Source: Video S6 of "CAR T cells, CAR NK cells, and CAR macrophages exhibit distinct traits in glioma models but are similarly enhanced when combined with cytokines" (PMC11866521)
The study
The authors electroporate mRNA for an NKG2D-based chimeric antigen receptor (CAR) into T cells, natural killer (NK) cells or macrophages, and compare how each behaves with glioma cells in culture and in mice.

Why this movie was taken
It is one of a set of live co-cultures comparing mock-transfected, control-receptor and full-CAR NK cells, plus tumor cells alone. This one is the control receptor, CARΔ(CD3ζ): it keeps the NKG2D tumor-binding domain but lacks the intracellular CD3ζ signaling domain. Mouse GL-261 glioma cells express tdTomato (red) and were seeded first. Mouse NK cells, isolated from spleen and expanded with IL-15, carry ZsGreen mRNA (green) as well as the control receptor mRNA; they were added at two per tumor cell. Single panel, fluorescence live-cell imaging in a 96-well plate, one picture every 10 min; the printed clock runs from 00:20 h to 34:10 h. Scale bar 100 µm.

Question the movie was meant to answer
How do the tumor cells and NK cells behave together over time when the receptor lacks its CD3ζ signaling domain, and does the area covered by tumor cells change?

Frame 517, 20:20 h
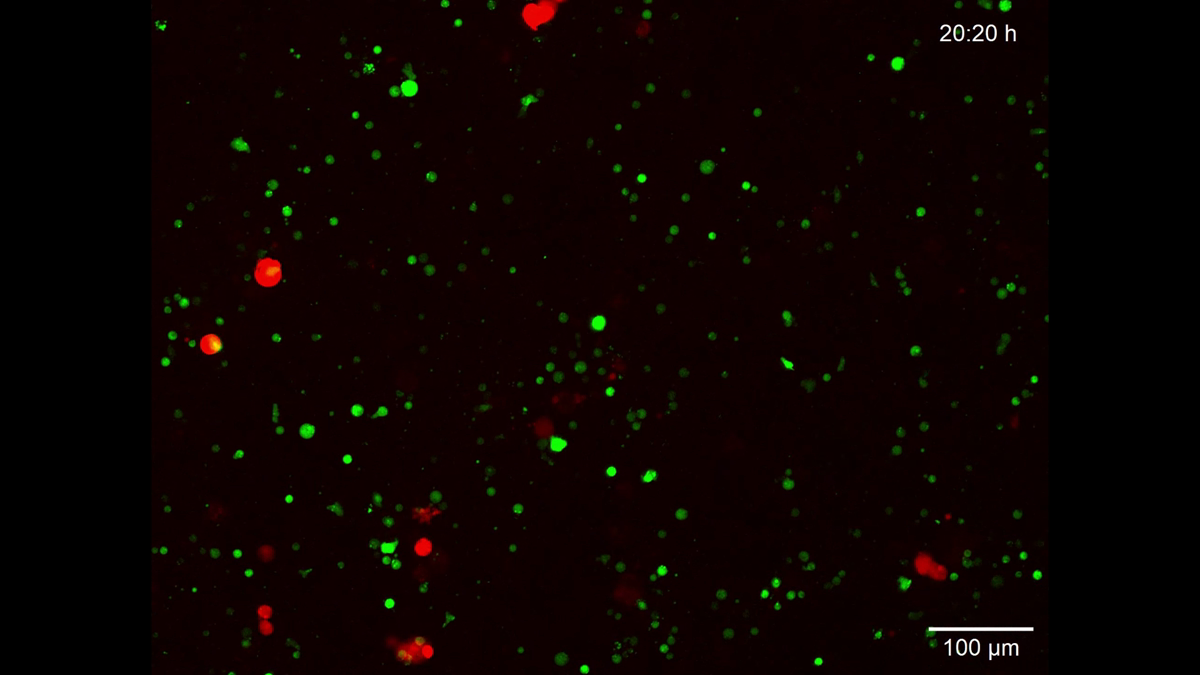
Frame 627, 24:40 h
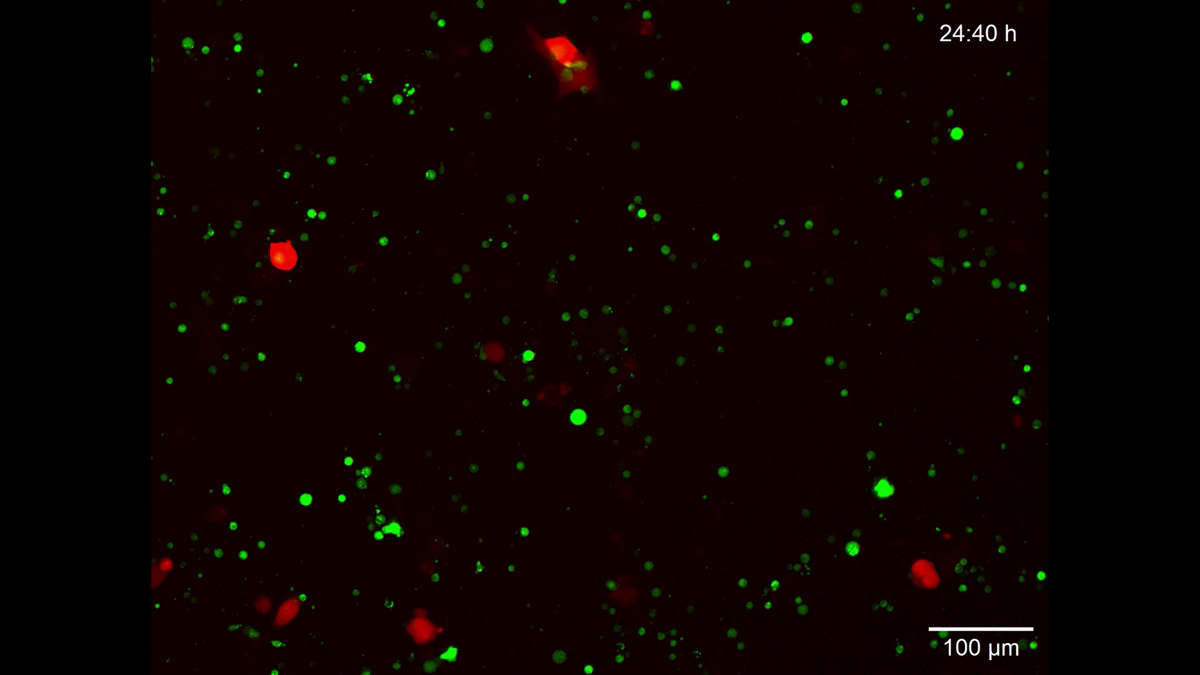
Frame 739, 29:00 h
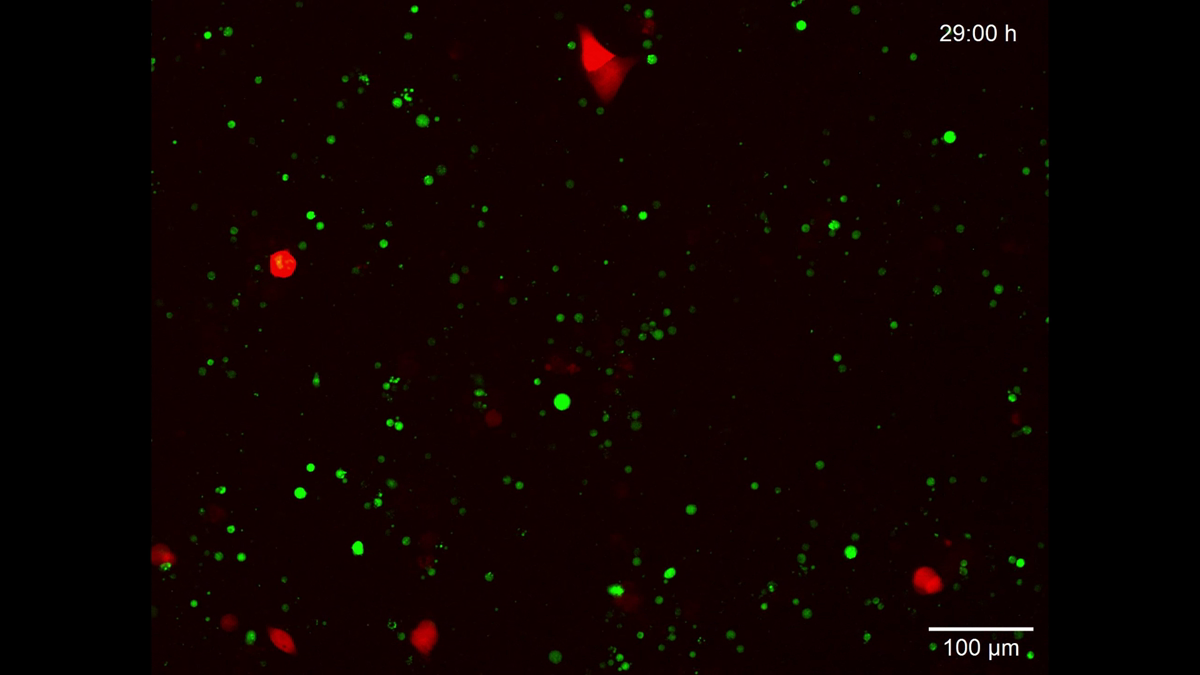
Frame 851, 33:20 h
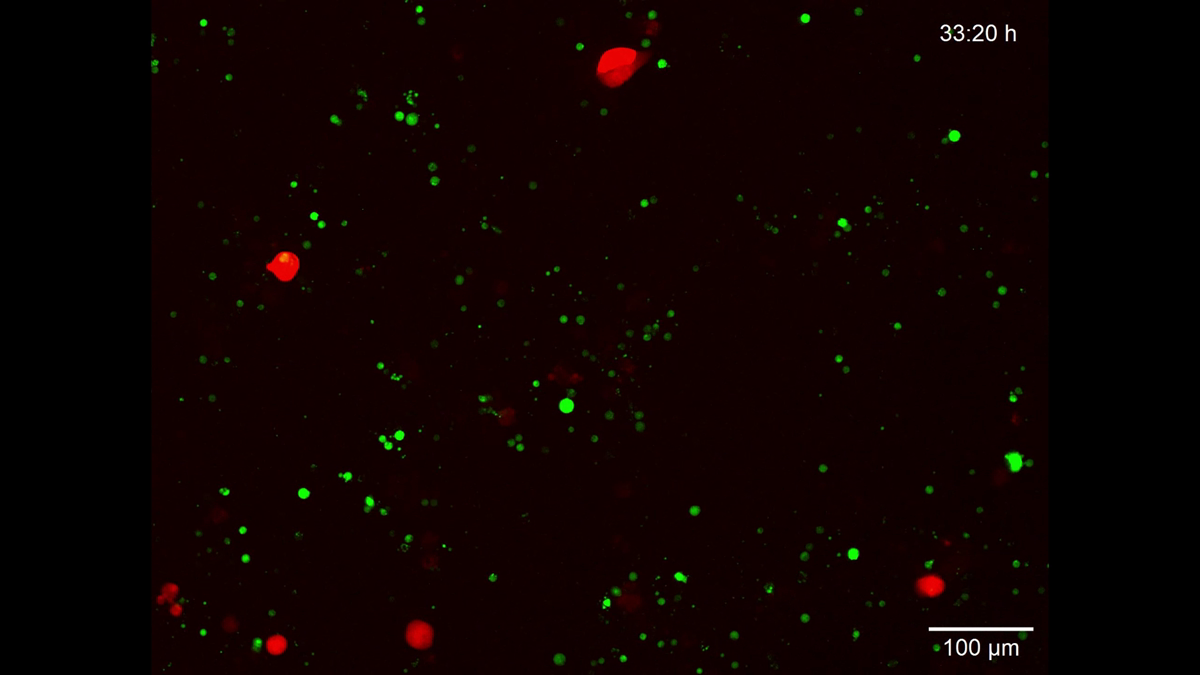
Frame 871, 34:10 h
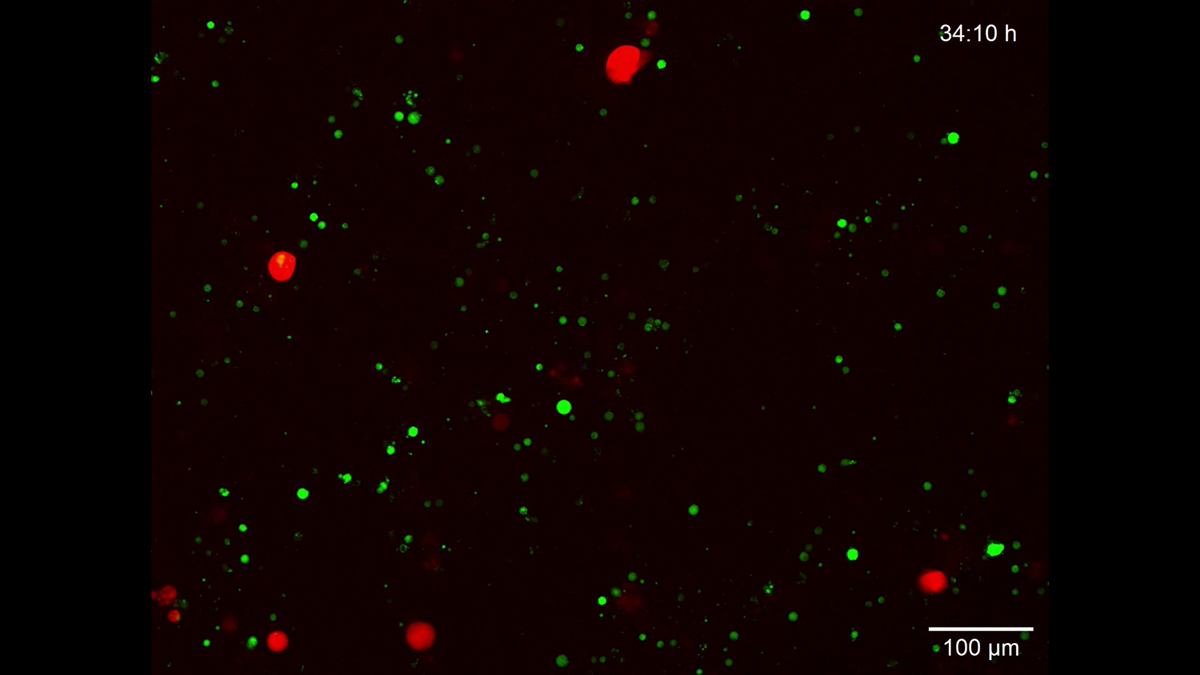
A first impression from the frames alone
A swollen tumor cell carries NK signal within its outline for about 17 h, grows and retracts knobs, and keeps its tdTomato. Seen: ZsGreen appears inside the projected outline from 16:40, changes position, becomes a compact bright spot around 21:30-23:30, and is several spots by 29:00-34:10. The host forms knobs around 21:30-22:30, loses them, and regrows and retracts one late. It stays bright and nearly in place while comparable spheres vanish. Inference: the NK cell may have been internalised and degraded (emperipolesis or cell cannibalism) by a tumor cell that is still partly alive. A NK cell crawling and then dying on top is the main alternative, and the projection cannot exclude it. If true, the tumor cell would be disposing of an attacker.

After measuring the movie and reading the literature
Killer cell apparently crawling inside one glioma cell
In one tumor cell, a killer cell's green signal appears within the outline in about ten minutes, crawls there for about six hours, then stops and stays to the end of the movie while the tumor cell keeps changing shape; this looks like a killer cell living inside a tumor cell, but a flat image cannot prove it.

What cannot be settled comes first: there are no z-sections, no membrane dye and no viability dye, so enclosure of the NK cell and life of the host are inferences from one cell.

Red area in this well falls from 30,128 to 8,134 pixels within about 9 h. I followed the upper of two round survivors at the left. Its interior holds no NK signal until 16:21. Ten minutes later an NK cell's worth of ZsGreen is within the outline, with a bright tip at the rim, as if still entering. For six hours it behaves like a live lymphocyte, moving about 8 µm per picture and changing shape. It comes within 2 px of the edge in 16 of 35 motile pictures, often flattened along the inside, and overhangs by more than 5% in none of the 35. Over the whole stay 106 of 107 pictures are contained; the exception is a different NK cell touching from outside. Dark clefts in the host's red beside it suit a vacuole, though gaps between knobs could do the same.

Some measurements weaken this. On the lower sphere, where an NK cell visibly works from outside and leaves, only 5 of 9 scored contacts overhang. In the CAR NK movie, 87 of 100 contacts score as inside, with runs to 26 pictures over one spread cell that I judge not entered. So containment alone does not prove entry; containment during six motile hours is the stronger evidence. I put entry at about 75%.

Disposal by the tumor cell is not supported. Green is about 8,100 units at 17.5 h and 7,200-8,000 after 28 h, with a dip near 25-26 h and two low readings near 21:40. The cell stops near 22 h, as green across the field slows; dying with its peers is simpler, but untested.

The host swells, carries knobs from 19:40, loses them, and forms and withdraws another at about 29.5-32 h. This suggests life; clipped red shows only that it did not lyse.

It is 1 of 26 long tracks here and 0 of 5 other movies, two of them NK. Few survivors in those wells mean no link to the receptor can be drawn. Tumor-only gives no green contact, against bleed-through.

The paper plots confluence and does not mention internalisation. NK cells entering tumor cells and dying, killing or living there are known. This adds one long mouse glioma candidate.

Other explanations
1. NK cell on top of or wedged beneath the sphere, dying there: about 22%. For: no z; 4 of 9 lower-sphere contacts also show little overhang; long contained runs occur in CAR NK. Against: six motile hours reaching the edge with 0 of 35 overhangs, and no exit in 17 h.
2. Given entry, digestion of the attacker by the tumor cell: about 10%. For: late puncta, green dip near 25-26 h. Against: green recovers; long motility first; arrest as the field slows. ZsGreen may resist digestion. Needs a lysosome marker; cannot be run.
3. Bleed-through, repeated pictures or track swap: about 3%. Against: no green contact in 48 tumor-only tracks; repeats removed; onset in a continuously tracked host.
4. Host already dead, with passive swelling and knobs: about 25% as to host state, compatible with any of these. For: rounded, swollen, red clipped. Against: a knob forms and withdraws 13-15 h after entry. Needs an impermeant dye; cannot be run.

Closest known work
Nearest, opened: PMC3824662. NK, CD8 T, LAK and CIK cells enter MCF7 cells, lie in vacuoles and die by granzyme B reuptake ('emperitosis'), proposed as tumor escape. Same: NK cell in a tumor cell that survives. Differs: carcinoma host, granzyme changes at 2-6 h, versus about 6 h of crawling here; no granzyme data here. It cites Wang 2009 (not opened).
PMC9016064 (opened): NK92MI in hepatoma cells, 24 h time-lapse; inner NK death below 13%, formation largely leads to host death. Same: inner NK can live. Differs: here the host remains.
PMC3610684 (opened): many tumor/immune pairs, NK dividing inside; U-87 glioma in the cell-line list; mouse B16 with human cells, mouse LAK in human cells. Differs: no mouse NK in mouse glioma in the passages read.
PMC9489212 (search abstract only): tumor-in-tumor structures resist T cells.
What is left as new: one long time-lapse candidate in a mouse NK/GL-261 pair.

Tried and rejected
Single-picture containment as proof of entry: rejected, common in CAR NK (87% of 100 contacts). Red brightness as viability: rejected, clipped. ZsGreen loss as digestion: not found beyond a temporary dip. Red clefts as proof of a vacuole: support only, hand-picked pictures. Automatic runs in CAR NK and control T: viewed and rejected by eye. Host track before about 11:40 jumps between objects and was not used; the lower-sphere track is lost at frames 451-469, so its 5 of 9 is rough.

